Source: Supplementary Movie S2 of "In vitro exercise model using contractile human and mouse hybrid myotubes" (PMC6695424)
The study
The authors grow myotubes from human skeletal muscle myoblasts (HSMM), from mouse C2C12 myoblasts, or from a 1:1 mixture of the two, apply electric pulse stimulation (EPS), and compare movement and secreted muscle factors.

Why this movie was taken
It is one of three movies, S1 to S3, of the three cultures under the same EPS. The file has no descriptive caption; by the order of the matching figure (human, C2C12, mixture) this is probably C2C12 alone, but that is not certain. Cells were differentiated for 7-8 days in low-serum medium, then given EPS (20 V/25 mm, 1 Hz, 4 ms pulses) for 16 h; movies were usually taken in about the last 15 min. Single transmitted-light greyscale view, 20X objective, CCD camera; no fluorescent marker. Images were acquired at 14.4 per second, but the file's playback speed relative to real time is not stated. No clock or scale bar is visible in the frames supplied.

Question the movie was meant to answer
Do the myotubes in this culture move during electrical stimulation, and if so how much, where in the field, and with what rhythm?

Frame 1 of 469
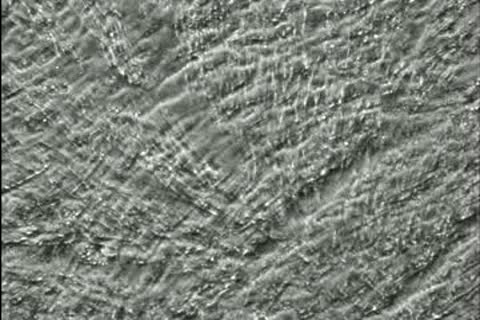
Myoblasts in this culture have probably withdrawn from the cell cycle and fused into multinucleated myotubes during a week in low serum. The frame fits that: long, roughly parallel ridges pack the field into a nearly continuous sheet, with bundles of different orientation meeting near its centre. Wide, smooth stretches beside the ridges are probably broad myotubes, and the granular patches between them may be unfused cells, organelle-rich cytoplasm or debris. Relief-like contrast alone cannot separate these, or tell mouse from human cells.

In skeletal muscle generally, a depolarising pulse activates the voltage sensor Cav1.1, which opens RyR1 on the sarcoplasmic reticulum. Released calcium binds troponin, myosin pulls on actin, and SERCA pumps calcium back so the cell relaxes. Myotubes with mature enough sarcomeres should therefore twitch with each 1 Hz pulse; immature ones may stay still. Neighbours could also be dragged passively through shared attachments.

One frame cannot reveal whether any myotube is shortening. Fine ripples run across the long axis of the upper-central bundle; they could be folds from tension or compaction, but they are too coarse to read as sarcomeres. The test is whether displacement recurs, and whether it is confined to certain myotubes or shared across the sheet.

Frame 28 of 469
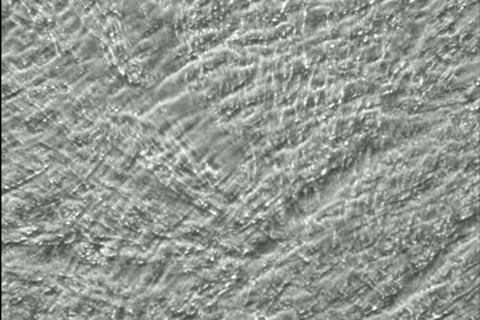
The broad smooth myotubes left of centre twitch once in this interval, and the current frame still shows them displaced. They creep slightly at first, probably the tail of an earlier relaxation, and lie still by about frame 14. At frames 20 to 22 the ridge bordering the smooth myotube then jumps sideways toward the tip of the granular strand, by roughly a third of its own thickness, and stays there to frame 28. Such a fast step fits calcium-triggered crossbridge force, and is too quick for crawling or growth.

Smaller shifts occur at the same moment in other places: at the junction of the bundles, in the furrowed broad band beyond it, and in a granular patch nearer the field edge. They point in different directions, so this is not drift or a shake of the dish. The cross-rippled bundle beside the smooth myotubes stays almost still, and its ripples persist as standing folds or surface texture.

The general loss of contrast soon after the first frame is an imaging change. Playback speed is unstated, so frame counts cannot yet be turned safely into seconds, and one twitch cannot show a rhythm.

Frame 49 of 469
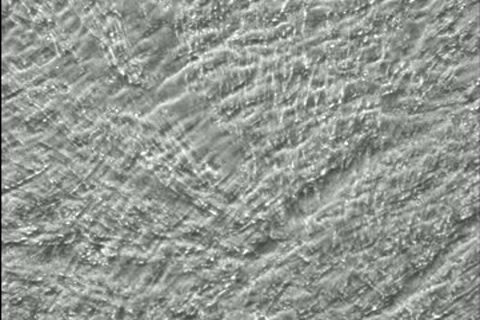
The broad smooth myotubes left of centre now relax from their twitch and end the interval at rest. The ridge bordering the smooth myotube stays near its displaced position for a frame or two. It then slides back away from the granular strand, passing half-way around frame 34 and lying still from about frame 44 to the current frame. The striped folds below return with it, over a somewhat smaller distance. The upper part of the granular strand and the cross-rippled bundle scarcely move.

The outward step took two or three frames, but the return takes ten or more. That asymmetry is what rapid calcium release followed by slower SERCA reuptake, crossbridge detachment and elastic recoil of the attachments would produce; calcium is not reported here. The junction of the bundles and the furrowed broad band beyond it return in the same period, so relaxation is roughly shared across the separate moving groups. No second twitch occurs before the current frame, so the rhythm is still untested.

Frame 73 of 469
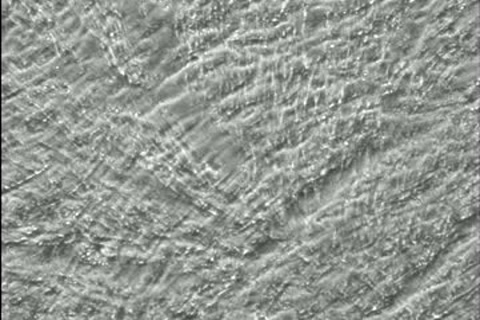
The same myotubes twitch a second time, and the twitch is largely over by the current frame. The ridge bordering the smooth myotube jumps toward the granular strand at frames 56 to 58, holds for several frames, then returns in steps from about frame 64. At the current frame about a fifth of the displacement remains. The last step coincides with a refresh of the whole image, so its exact timing is uncertain.

The twitch begins 36 frames after the first, at frame 20, in the same cells, in the same direction and with a similar size. A repeat this faithful points to an imposed trigger. If each 1 Hz pulse drives one twitch, 36 file frames are 1 s and each acquired image is spread over about 2.5 file frames. If every file frame were an acquired image, the gap would be 2.5 s, which is not a whole number of pulses. The junction of the bundles and the furrowed band beyond it move at the same moment, as separate excitable myotubes sharing one pulse would. The cross-rippled bundle remains nearly still.

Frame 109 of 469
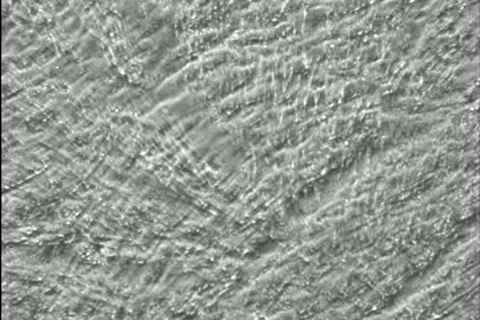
The myotubes left of centre rest, twitch a third time and relax most of the way again. The ridge bordering the smooth myotube settles to rest by about frame 85, jumps toward the granular strand at frames 92 to 94, and stays displaced to about frame 101. It then returns, passing half-way near frame 105, with about a quarter of the displacement left at the current frame. The twitch is as large as the first two.

Onsets now fall at frames 20, 56 and 92, a constant 36 frames apart, as expected if every pulse releases calcium and drives one contraction. On the reading that 36 frames are one pulse period, the rise takes under 0.1 s and the half-return about 0.4 s. The tip of the granular strand is drawn along slightly, while the strand farther back stays fixed. The zone between ridge and strand tip is therefore squeezed, which suggests that shortening occurs there and that the ridge is pulled sideways toward it. Relief contrast cannot prove which cell generates the force.

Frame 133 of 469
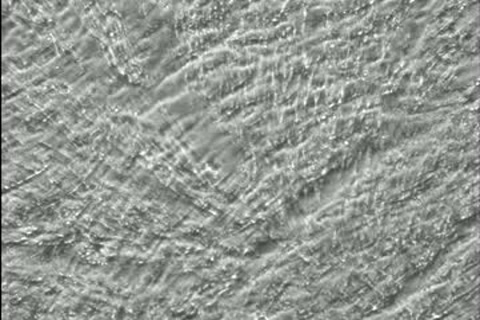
The myotubes left of centre complete their relaxation, rest, and then twitch again just before the current frame. The ridge bordering the smooth myotube loses the last of its offset by about frame 116 and stays quiet until it jumps at frames 128 to 130. At the current frame it is held near its full displacement. It moves mainly sideways, across its own length, toward the tip of the granular strand. The smooth surface and the striped folds move with it, while the neighbouring part of the cross-rippled bundle holds position.

This is the fourth onset, again 36 frames after the last, so one twitch per pulse is now well supported if 36 frames are 1 s. The junction of the bundles, the furrowed broad band beyond it and a granular patch near the field edge shift in the same few frames, in their own directions. Several separate groups therefore respond together, which suits one electric pulse reaching all of them better than a wave passing from cell to cell. Some of these cells may still be dragged passively.

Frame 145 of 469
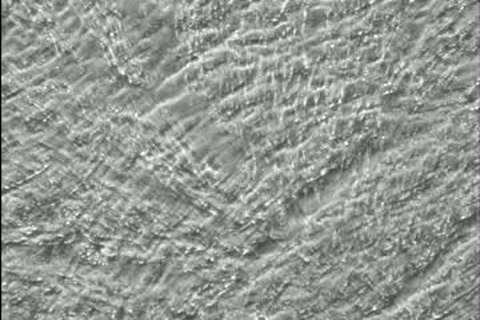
The small group of myotubes left of centre holds its contraction at first, then relaxes by the current frame. The ridge bordering the smooth myotube stays fully displaced to about frame 138, drops past half-way around frame 141, and keeps only about a fifth of its displacement at frame 145. The final step coincides with a whole-field image refresh, so the end of relaxation may have been shown late.

The order, a short plateau and then a slower return, is what calcium reuptake by SERCA, crossbridge detachment and elastic recoil would produce, though calcium is not measured. Weakly moving places, such as the fibres beyond the base of the granular strand, seem to return all at once at that refresh. Their apparent step back therefore says little about how fast those cells relax. At 36 frames per pulse the interval covers about a third of a cycle, and no new twitch is expected or seen.

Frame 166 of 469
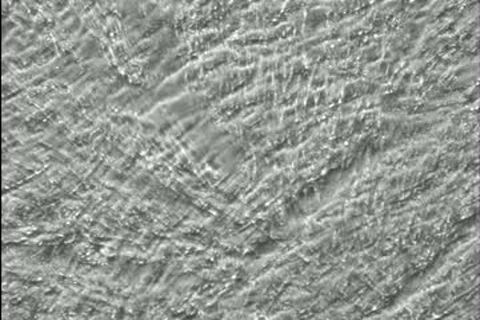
The small group of myotubes left of centre stays quiet for most of this interval, then twitches at its end. The ridge bordering the smooth myotube loses its last small offset by about frame 157 and holds position until frame 164. It then jumps toward the granular strand and is almost fully displaced by the current frame. The smooth surface and the striped folds are carried with it, and the strand's tip is drawn a little the same way, while the adjoining cross-rippled bundle stays in place.

This is the fifth onset, 36 frames after the one at frame 128, with no missed cycle between. At one pulse per 36 frames, the myotubes are following every pulse, and a quiet phase of several tenths of a second separates the twitches, so relaxation is nearly complete before each new one. The junction of the bundles and the furrowed band beyond it begin to move in the same frames, so excitation reaches the separate groups almost together.

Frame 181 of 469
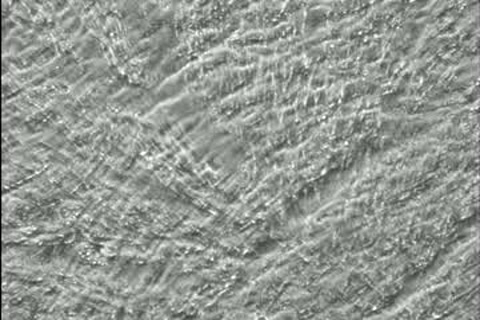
The myotubes left of centre go through the plateau and most of the relaxation of one twitch. The ridge bordering the smooth myotube stays fully displaced toward the granular strand to about frame 173, steps back past half-way around frame 177, and keeps about a quarter of its displacement at the current frame. The striped folds and smooth surface return with it, and the adjoining part of the cross-rippled bundle stays put throughout.

At one pulse per 36 frames, this covers about 0.4 s. A plateau of roughly a quarter of a second and a half-return soon after would suit a calcium transient that is cleared before the next pulse. The image is updated in steps in this file, however, so fine relaxation timing is unsafe. The size of the twitch matches the earlier ones, so the myotubes show neither fatigue nor facilitation so far.

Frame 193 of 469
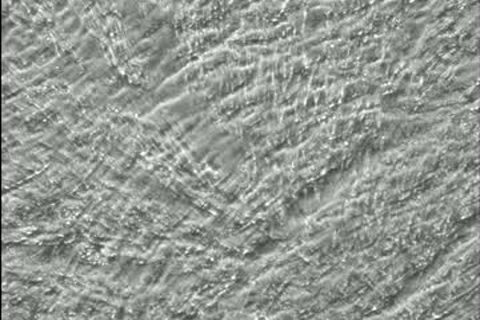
The myotubes left of centre finish relaxing and come to rest. The ridge bordering the smooth myotube sheds its last quarter of displacement, reaches its resting position by about frame 188 and holds it to the current frame. The smooth surface, the striped folds and the tip of the granular strand are also at rest, and no new movement begins.

At one pulse per 36 frames, this covers about a third of a second late in the cycle, so stillness is what a paced muscle cell should show between pulses. It also means that the myotubes return to the same place after each twitch, so no displacement is building up. Complete return implies that the attachments recoil elastically and that little tension is left over; resting tension itself cannot be read from position.

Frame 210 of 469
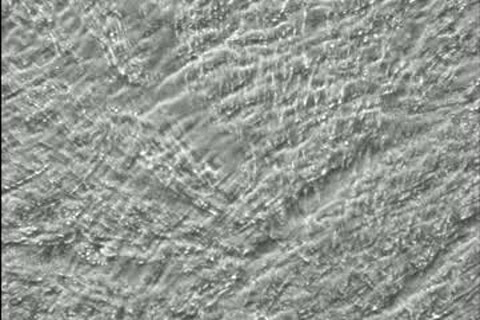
The myotubes left of centre rest, twitch again and begin to relax. The ridge bordering the smooth myotube is still until frame 200, jumps toward the granular strand by frame 202, stays displaced to about frame 209, and has lost roughly a quarter of its displacement by the current frame. The smooth surface and striped folds follow, and the tip of the granular strand is drawn a shorter way in a similar direction. The adjoining part of the cross-rippled bundle holds.

This is the sixth onset, again 36 frames after the last. The twitch is close in size to the first, so the force reaching these attachments is steady from pulse to pulse. The junction of the bundles, the furrowed band beyond it and the granular patch nearer the field edge shift together with it, so movement is shared among separate groups, with still cells between them. The groups probably hold myotubes with working sarcomeres, while the still cells may be unfused, immature or more firmly held.

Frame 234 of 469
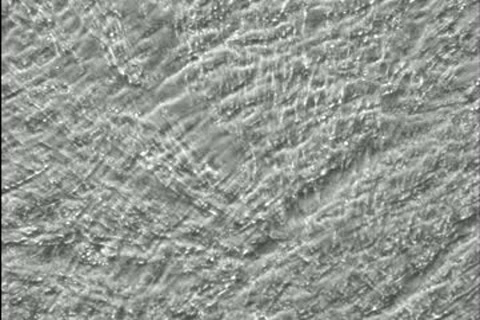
The myotubes left of centre relax from one twitch and then rest; they do not twitch again by the current frame. The ridge bordering the smooth myotube slides away from the granular strand, passes half-way around frame 213, and keeps only a small offset after frame 217. It reaches its resting position by about frame 231. The smooth surface and striped folds return with it, and the adjoining part of the cross-rippled bundle barely moves.

The steps at frames 217 and 231 fall on image updates, and the first is a whole-field refresh, so the slow tail between them may partly be an old image held on screen. The early part of the return does not depend on those updates and is still several times slower than the jump. That suits calcium reuptake, crossbridge detachment and elastic recoil. At one pulse per 36 frames, the next twitch is due just after the current frame.

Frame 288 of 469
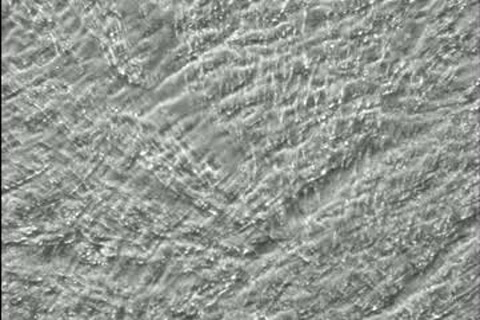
The myotubes left of centre twitch twice, and the second twitch is still relaxing at the current frame. The ridge bordering the smooth myotube jumps toward the granular strand at frames 236 to 238, holds, and is back at rest by about frame 260. It jumps again at frames 272 to 274, stays displaced to about frame 279, then returns past half-way near frame 285, with about a third of its displacement left at frame 288. The two twitches match in size and direction.

Their onsets are 36 frames apart and continue the series from frame 20 without a missed or extra beat, as one twitch per 1 Hz pulse would if 36 frames are 1 s. The junction of the bundles, the furrowed band beyond it and the granular patch nearer the field edge move in step each time. Every group keeps its own direction, and the adjoining cross-rippled bundle stays nearly still, so the pattern of force and restraint is repeated from pulse to pulse. It is neither growing nor spreading to new cells.

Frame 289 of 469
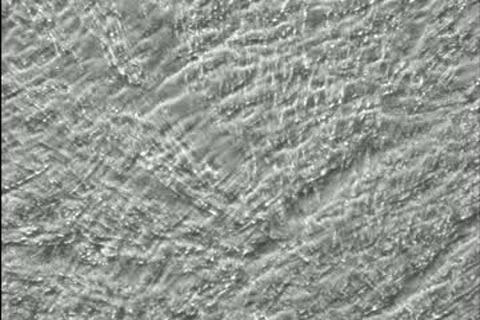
The myotubes probably continue to relax across this single-frame step. The ridge bordering the broad myotube left of centre moves slightly farther from the granular strand, from about a third to about a fifth of its twitch displacement. Several weakly moving fibres elsewhere also jump back to their resting place. Fine detail sharpens across the whole field at once, almost certainly an image refresh from video compression. Part of this step is therefore relaxation that had already happened but had not been drawn, and no speed should be read from it.

The refresh does not create the twitches. Their jumps come between such refreshes, and they come every 36 frames whether or not one is near. Displacement of the ridges, more than softened or sharpened relief, is the safe sign of contraction.

The broad myotube now shows faint streaks along its length. They could be bundles of myofibrils or surface folds, but they do not resolve sarcomeres, so they cannot show how mature its contractile machinery is.

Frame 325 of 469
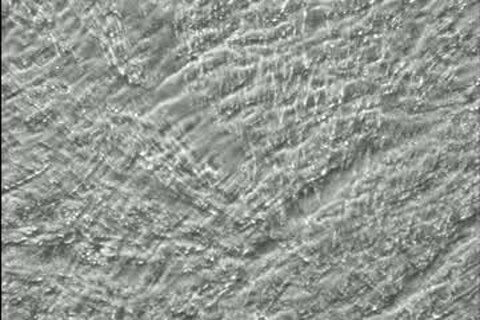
The myotubes left of centre rest, twitch once and relax most of the way. The ridge bordering the broad myotube settles to rest by about frame 303, jumps toward the granular strand at frames 308 to 310, and stays displaced to about frame 317. It then returns past half-way around frame 321, with about a quarter of the displacement left at the current frame. The broad myotube's surface and nearby folds move with it, and the strand's tip follows a little.

The onset is again 36 frames after the last, so this interval holds one full cycle. The first and last frames look alike only because they catch nearly the same late phase of relaxation, one period apart. The other moving groups, at the junction of the bundles and in the furrowed band beyond it, complete the same cycle. The whole response is small, about a third of a ridge's thickness at most, which would suit myotubes pulling against firm attachments or having only partly assembled sarcomeres.

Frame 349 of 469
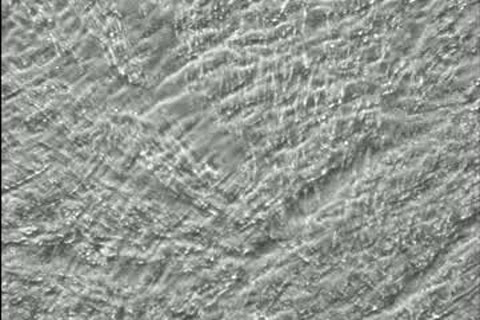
The myotubes left of centre finish relaxing, rest, and twitch just before the end of the interval. The ridge bordering the broad myotube is still until frame 344, jumps toward the granular strand within about three frames, and is held near full displacement at the current frame. It moves mainly across its own length, with the broad myotube's surface and the striped folds. The strand's tip follows over a shorter distance, so the zone between them is squeezed by a few per cent, while tissue on the ridge's other side is stretched.

At one pulse per 36 frames, the rise takes under 0.1 s, fast enough for calcium-triggered crossbridge force and too fast for crawling or growth. This is the tenth onset in an unbroken 36-frame series, so pacing by the pulses is well supported. The squeezed zone between ridge and strand is the best candidate for the shortening cell, with the ridge as its passive load. Relief contrast alone cannot prove it.

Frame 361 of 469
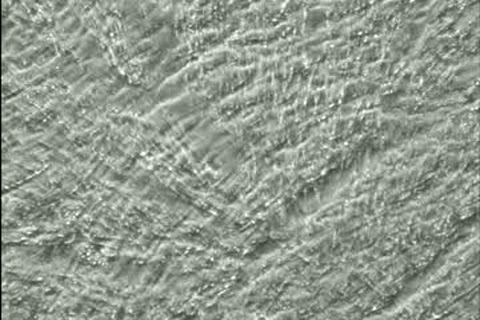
The contraction holds briefly and then gives way to relaxation. The ridge bordering the broad myotube keeps its full displacement only to about frame 351, steps back from the granular strand to about half by frame 357, and has roughly a fifth left at the current frame. The broad myotube's surface and the strand's tip return with it. The last steps, at frames 360 and 361, lead into a whole-field image refresh like the one at frame 289, so the end of the return is less well timed.

At one pulse per 36 frames, the contracted state lasts about a quarter of a second and the interval covers a third of one. That is an ordinary duration for a twitch driven by one calcium transient, and no sustained tension is needed to explain it. The ridge is recoiling rather than being pulled anew, because its motion simply reverses the path of the jump.

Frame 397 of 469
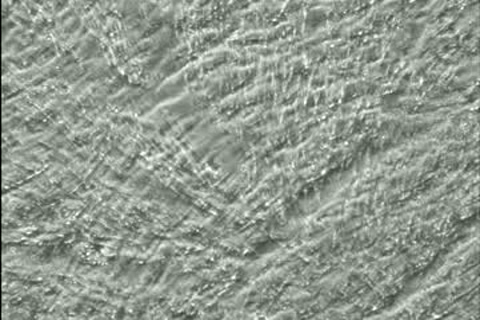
The myotubes left of centre rest, twitch once and relax most of the way, as in earlier cycles. The ridge bordering the broad myotube reaches rest by about frame 375, jumps toward the granular strand at frames 380 to 382, and stays displaced to about frame 389. It returns past half-way around frame 394, with about a quarter of the displacement left at the current frame. The myotube's surface changes shading as it moves with the ridge, and the strand's tip follows slightly. The adjoining part of the cross-rippled bundle and the tissue just below the bright cluster hold position.

This is one complete cycle of 36 frames, and its size matches the first twitches. At one twitch per pulse, the cells have now answered eleven successive pulses without weakening. Steady size suggests that calcium stores refill and crossbridges recover between pulses, at least over these seconds, although neither is measured. The other moving groups keep the same step.

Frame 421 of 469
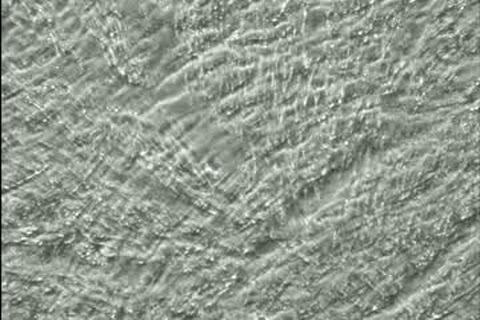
The myotubes left of centre finish relaxing, rest, and twitch before the end of the interval. The ridge bordering the broad myotube is still from about frame 404, jumps toward the granular strand at frames 416 to 418, and remains fully displaced at the current frame. The broad myotube's surface moves with it, and the strand's tip is drawn a shorter way, so strain is concentrated between them.

The onset is the twelfth of the 36-frame series. Image refreshes come every 72 frames, at different points of the cycle from the jumps, so compression does not explain the jumps. The junction of the bundles, the furrowed band beyond it and the granular patch nearer the field edge also move, each in its own direction. A shared pulse acting on several separate groups of contractile myotubes explains this better than one group dragging the whole sheet, because nearly still tissue lies between them.

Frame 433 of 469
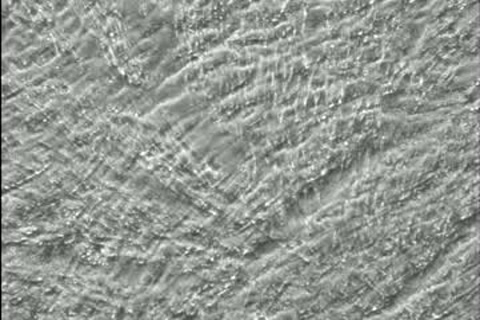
The contraction is held for a few frames and then relaxes. The ridge bordering the broad myotube stays fully displaced to about frame 425, steps back from the granular strand past half-way around frame 429, and keeps about a fifth of its displacement at the current frame. The strand's tip and the striped folds return with it, so the twitch begun at frame 416 is followed by recoil within a few tenths of a second at one pulse per 36 frames.

In the current frame, fine detail sharpens across the whole field, including the streaks on the broad myotube. This is another compression refresh, and it makes the last part of the return look abrupt, most of all in weakly moving fibres. Refreshes 72 frames apart span two twitches, yet twitches occur every 36, so the rhythm cannot come from them. Slower return than rise again suits calcium reuptake and elastic recoil, without proving either.

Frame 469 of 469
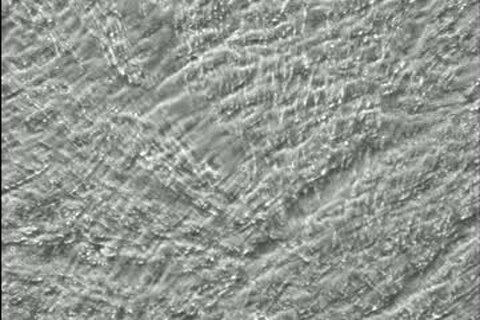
The myotubes left of centre rest, twitch once more and are part-way through relaxing when the movie ends. The ridge bordering the broad myotube reaches rest by about frame 447, jumps toward the granular strand at frames 452 to 454, stays displaced to about frame 461, and has about a third of its displacement left at the end. This is the thirteenth onset, each 36 frames after the last to within one frame, and its size is close to the first.

So the sheet stays attached and responds with small, regular twitches in several separate groups, strongest beside the broad myotube. One twitch per 1 Hz pulse is the simplest reading, with 36 file frames to the second. The response is neither growing, fading nor spreading over these cycles. Immature sarcomeres, uneven excitation or stiff attachments could each explain why much of the sheet stays still. Calcium imaging under EPS would separate unexcited cells from excited cells that produce too little force to move.

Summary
The movie's myotubes twitch weakly, repeatedly and in strict rhythm. The ridge bordering the broad myotube left of centre jumps toward the tip of the granular strand 13 times, starting near frames 20, 56, 92, 128 and so on to 452. Each jump takes two or three frames, holds to about the eighth to tenth frame, is half undone by about the fourteenth, and is followed by a quiet phase. In skeletal muscle generally, a pulse opens RyR1 through Cav1.1, calcium triggers crossbridge force, and SERCA reuptake relaxes the cell. Calcium was not imaged here, but in other C2C12 cultures under 1 Hz pulses calcium rises in step with the pulses (PMC3534077).

The onsets are 36 frames apart. That would be 2.5 s if every file frame were an acquired image, which is not a whole number of pulses. It is exactly 1 s if the file holds 2.5 frames per acquired image. Movie S3 also shows a 36-frame rhythm. One twitch per pulse is therefore the likely reading, with a rise under 0.1 s and a half-return near 0.4 s. The sheet stays attached throughout.

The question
The movie answers it: the culture moves, a little, in several places and regularly. The largest displacement is about a third of the bordering ridge's thickness, mainly sideways to that ridge. About a quarter of the field shifts clearly. Besides the main group, movement appears where the bundles meet and below, in the furrowed broad band beyond that junction, in a granular patch nearer the field edge, and beyond the base of the granular strand. These groups start within about two frames of each other but point in different directions, with nearly still tissue between them, so this is not stage drift. Much of the cross-rippled bundle is almost motionless.

Compression does not make the rhythm. Whole-field refreshes come every 72 frames and miss the onsets, and Movie S1 has the same refreshes without any 36-frame movement. Refreshes and smaller updates do make late relaxation look stepped, especially in weakly moving cells. The frame rate of 36 per second is inferred, and no length scale is available.

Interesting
Displacement rises several times faster than it returns. Rapid calcium release followed by slower reuptake, crossbridge detachment and elastic recoil would explain this. I am confident of the asymmetry, less of its cause or of the shape of the tail. Uncompressed images with a calcium indicator and a pulse marker, with and without partial SERCA inhibition, would test it.

The twitch keeps its size within about 10% over the complete cycles, with no clear trend, so short-term fatigue or facilitation is not evident. In other C2C12 cultures, contractions lasted at least 3 h of stimulation (PMC3534077). Force at the start and end of the 16 h, and at higher pulse rates, would test endurance.

The zone between the ridge and the strand's tip is squeezed by a few per cent while tissue on the ridge's other side is stretched. Shortening probably occurs in that zone, with the ridge as a dragged load. I am moderately sure, because relief contrast can distort apparent strain. Blocking myosin should abolish the motion but spare calcium transients.

Only part of a continuous sheet moves. C2C12 myotubes generally stay immature, with little sarcomere development, under conventional culture (PMC4650824), so sarcomere maturity may vary locally; excitability and attachment could too. Calcium imaging, then α-actinin and adhesion staining of the same cells, would separate these.

